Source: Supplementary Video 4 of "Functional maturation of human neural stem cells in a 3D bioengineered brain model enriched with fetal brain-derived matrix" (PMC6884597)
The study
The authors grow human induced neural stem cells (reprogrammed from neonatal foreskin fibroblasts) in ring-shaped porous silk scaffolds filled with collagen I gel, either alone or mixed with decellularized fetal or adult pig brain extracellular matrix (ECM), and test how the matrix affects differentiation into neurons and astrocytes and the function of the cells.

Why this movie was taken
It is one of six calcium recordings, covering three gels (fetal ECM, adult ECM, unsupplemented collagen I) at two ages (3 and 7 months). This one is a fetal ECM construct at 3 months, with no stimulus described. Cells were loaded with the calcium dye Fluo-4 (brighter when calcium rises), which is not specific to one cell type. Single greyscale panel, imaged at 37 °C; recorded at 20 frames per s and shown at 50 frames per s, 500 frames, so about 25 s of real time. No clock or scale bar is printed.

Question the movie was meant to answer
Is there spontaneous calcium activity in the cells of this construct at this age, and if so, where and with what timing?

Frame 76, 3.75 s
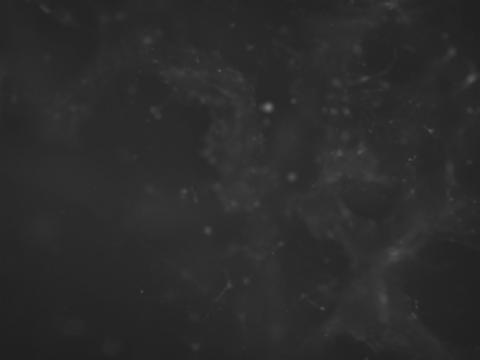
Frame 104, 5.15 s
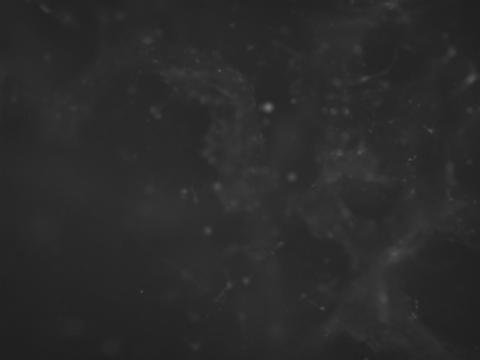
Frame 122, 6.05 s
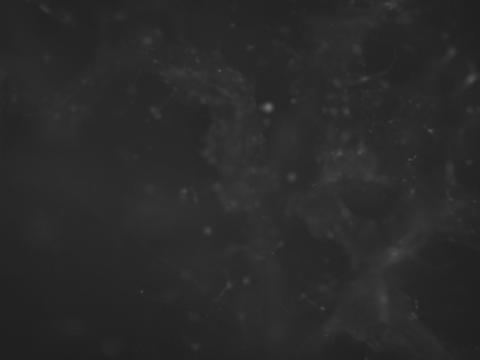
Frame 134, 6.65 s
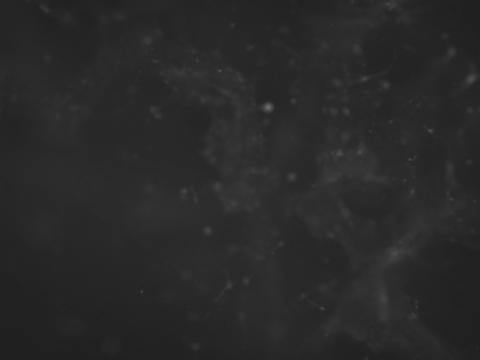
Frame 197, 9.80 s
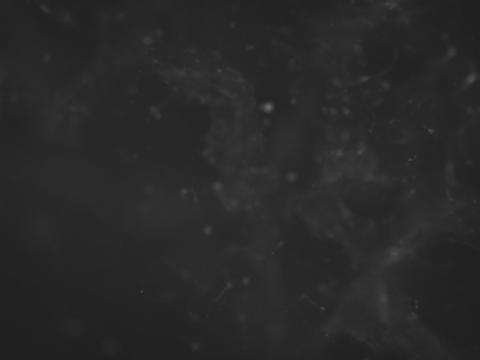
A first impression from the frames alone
A resting cell switches on abruptly, then cycles to the end with a quickening rhythm and a rising calcium floor. Seen: the soma is at rest until about 3.1 s, jumps within two frames, and then rises at intervals that shorten from about 1.0-1.1 s (3.1, 4.1, 5.1, 6.2 s) to about 0.8 s (10.5-12.9 s) and 0.6-0.7 s (18-22 s). Calcium never returns to its starting level, and its low points climb. The soma is indistinct at 0.00 s and stays distinct in most later frames. The middle cell of the row below the upper-right process keeps about 1.4 s over much of the movie, so the quickening is not simply a clock fault. Known: stacked calcium loads raise the floor when entry or release outpaces clearance. Inference: either a neuron enters a bursting mode with slow depolarisation, or an ER release cycle speeds up as stores or cytosolic calcium rise. The feedback between floor and rate is the unusual part: each cycle could start sooner because the previous one was not cleared.

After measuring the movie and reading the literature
A silent cell switches on and speeds up
One quiet cell in a lab-grown human neural tissue suddenly began pulsing with calcium and nearly doubled its pace within 20 seconds, as did a second, already active cell, while two other rhythmic cells kept steady; the raised calcium level is explained by pulses overlapping, and whether it also speeds the cell up could not be settled.

In this 3-month fetal-matrix construct, one cell at the edge of the lower cell band is silent for 3.1 s, lights up within two frames, and pulses to the end. The jump is about five times the largest in 150 random patches, without measured drift or saturation. The first reader's sighting is real.

What is untested comes first: nothing identifies this cell or its electrical state, no light control exists, and the clean data are too few to decide whether calcium feeds back on rate.

The clock needed care. Seventy-six frames are exact copies, mostly at 15-17.5 s and after 22 s. Other cells' decays there look too slow on the file clock and too fast with copies deleted, so only intervals with at most one copy were used. Those 15 shorten from about 1.05 s to 0.55 s or less (rho -0.93).

The cell is not alone. Of three cells here with enough clean intervals, two quicken and one stays at 1.0 s; a fourth, with fewer, also stays steady. Steady neighbours rule out a clock fault, while two separated cells quickening together leaves a shared drive open, including one from the imaging itself. In the other five movies no testable detection quickens significantly (0 of 21), although many in Video 3 lean that way, and two movies offered none. A switch-on with a raised floor is seen by eye in all three 7-month movies.

The floor rises in steps and levels off near 12.7 while the rate still increases. Equal calcium loads with one decay time and a mildly compressive dye reproduce the first 14.8 s (R2 0.97), and a fit to the first 9.7 s, given later pulse times, predicts most of the later floor (R2 0.70). This explains the floor, not the quickening. The proposed feedback shows a raw correlation that disappears once the preceding interval is fixed, but simulations show the clean test would often miss a real effect.

The most likely biology is a neuron firing or bursting under slowly growing drive, with calcium stacking as a consequence; cell type and drive are inferred. Dye or light effects are a serious rival.

The paper reports no significant oscillation at 3 months and shows only UMAP clusters for that age; its 7-month traces include cells that step up mid-recording, without comment. Calcium stacking to a plateau during repetitive firing is known. What remains new is small: two quickening cells in one recording.

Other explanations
1. Calcium-to-rate feedback (calcium-activated cation current, or ER release hastened by residual calcium): about 15%. For: trough versus next interval rho -0.57 (file time) and -0.80 in 9 clean pairs; the residual trough after the passive fit leans the right way (r -0.49, p=0.13). Against: with the preceding interval fixed, -0.22 (p=0.29) and -0.08 (p=0.83, n=9), and +0.03 with position fixed too; floor plateaus while rate rises. The test is weak: simulated power with 9 pairs is only 0.20-0.51 for feedback of 0.05-0.15 s per grey level; with 25 pairs 0.54-0.95, but it then gives 27% false positives under slow drift, and the real 25 include distorted intervals. So not supported, not excluded.
2. Recording-induced or shared bath drive (light, dye chelation, warming): about 20%. For: A goes from silent to active during imaging and two separated cells quicken together; fluo-4 or BAPTA loading induced calcium spikes in SCN neurons (PMC2835761). Against: two rhythmic cells stay steady, active spots do not increase (8, 5, 5, 4, 5 per 5 s), neighbour (209,151) switches off at 12-15 s, those induced spikes last 5-60 s. No control available.
3. Slow ER oscillation in an astrocyte or progenitor: about 4%. Against: 50-100 ms rises at 1-2 Hz. Not excluded.
4. Clock, drift or bleaching artefact as the whole cause: about 1%. Two steady cells and constant K decays in clean stretches argue against.

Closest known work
Nearest opened: PMC3749121 (opened, passages): calcium loads summate during tonic firing to a plateau not due to dye saturation, higher for faster firing in proximal dendrites. Same floor principle; differs in being evoked firing in thalamic dendrites. Left as new here: only the spontaneous switch-on plus quickening in individual cells of this human 3D tissue.
PMC6884597 (source, opened): same preparation, step-on and oscillating ROIs plotted at 7 months, no interval or floor analysis found.
PMC11452489 (opened, passages): large calcium transients in cultured neurons mostly come from spikes on plateau depolarisations; no quickening in passages read.
PMC3240235 (abstract only): silent-to-persistent firing through a calcium-activated cation current; closest to the feedback idea.
PMC2835761 (opened, passages): fluo-4 induces much slower calcium spikes.
PMC5671755 (opened, passages): human midbrain stem cell transients, movie at 0.33 Hz, too slow for this rhythm.
PMC6739638 (opened, passages): unsynchronised single-cell transients in human organoids; no quickening in passages read.

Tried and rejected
Removing duplicates, as the first reader proposed, exaggerates the quickening (0.35-0.5 s late); raw file time understates it (after cycle 8, rho -0.32, p=0.20); clean intervals only were kept. A pass with over-sensitive event detection (40 events) wrongly dismissed cell Q (rho -0.09); with 25 events and clean intervals it clearly quickens. A stricter detection in a check caught only 14 of A's 27 onsets and is not significant on its 6 clean intervals (rho -0.54, p=0.27); it missed visible pulses, so the fuller list is used. No phase locking of A to Q or L (p 0.21, 0.69), but on that incomplete list. First differences of trough and interval: rho 0.26, p=0.22. Linear summation fits less well (R2 0.94); one model over the whole file is poorer still (0.76-0.95) because of the clock. Most detections plotted for Videos 5 and 6 look like compression noise.

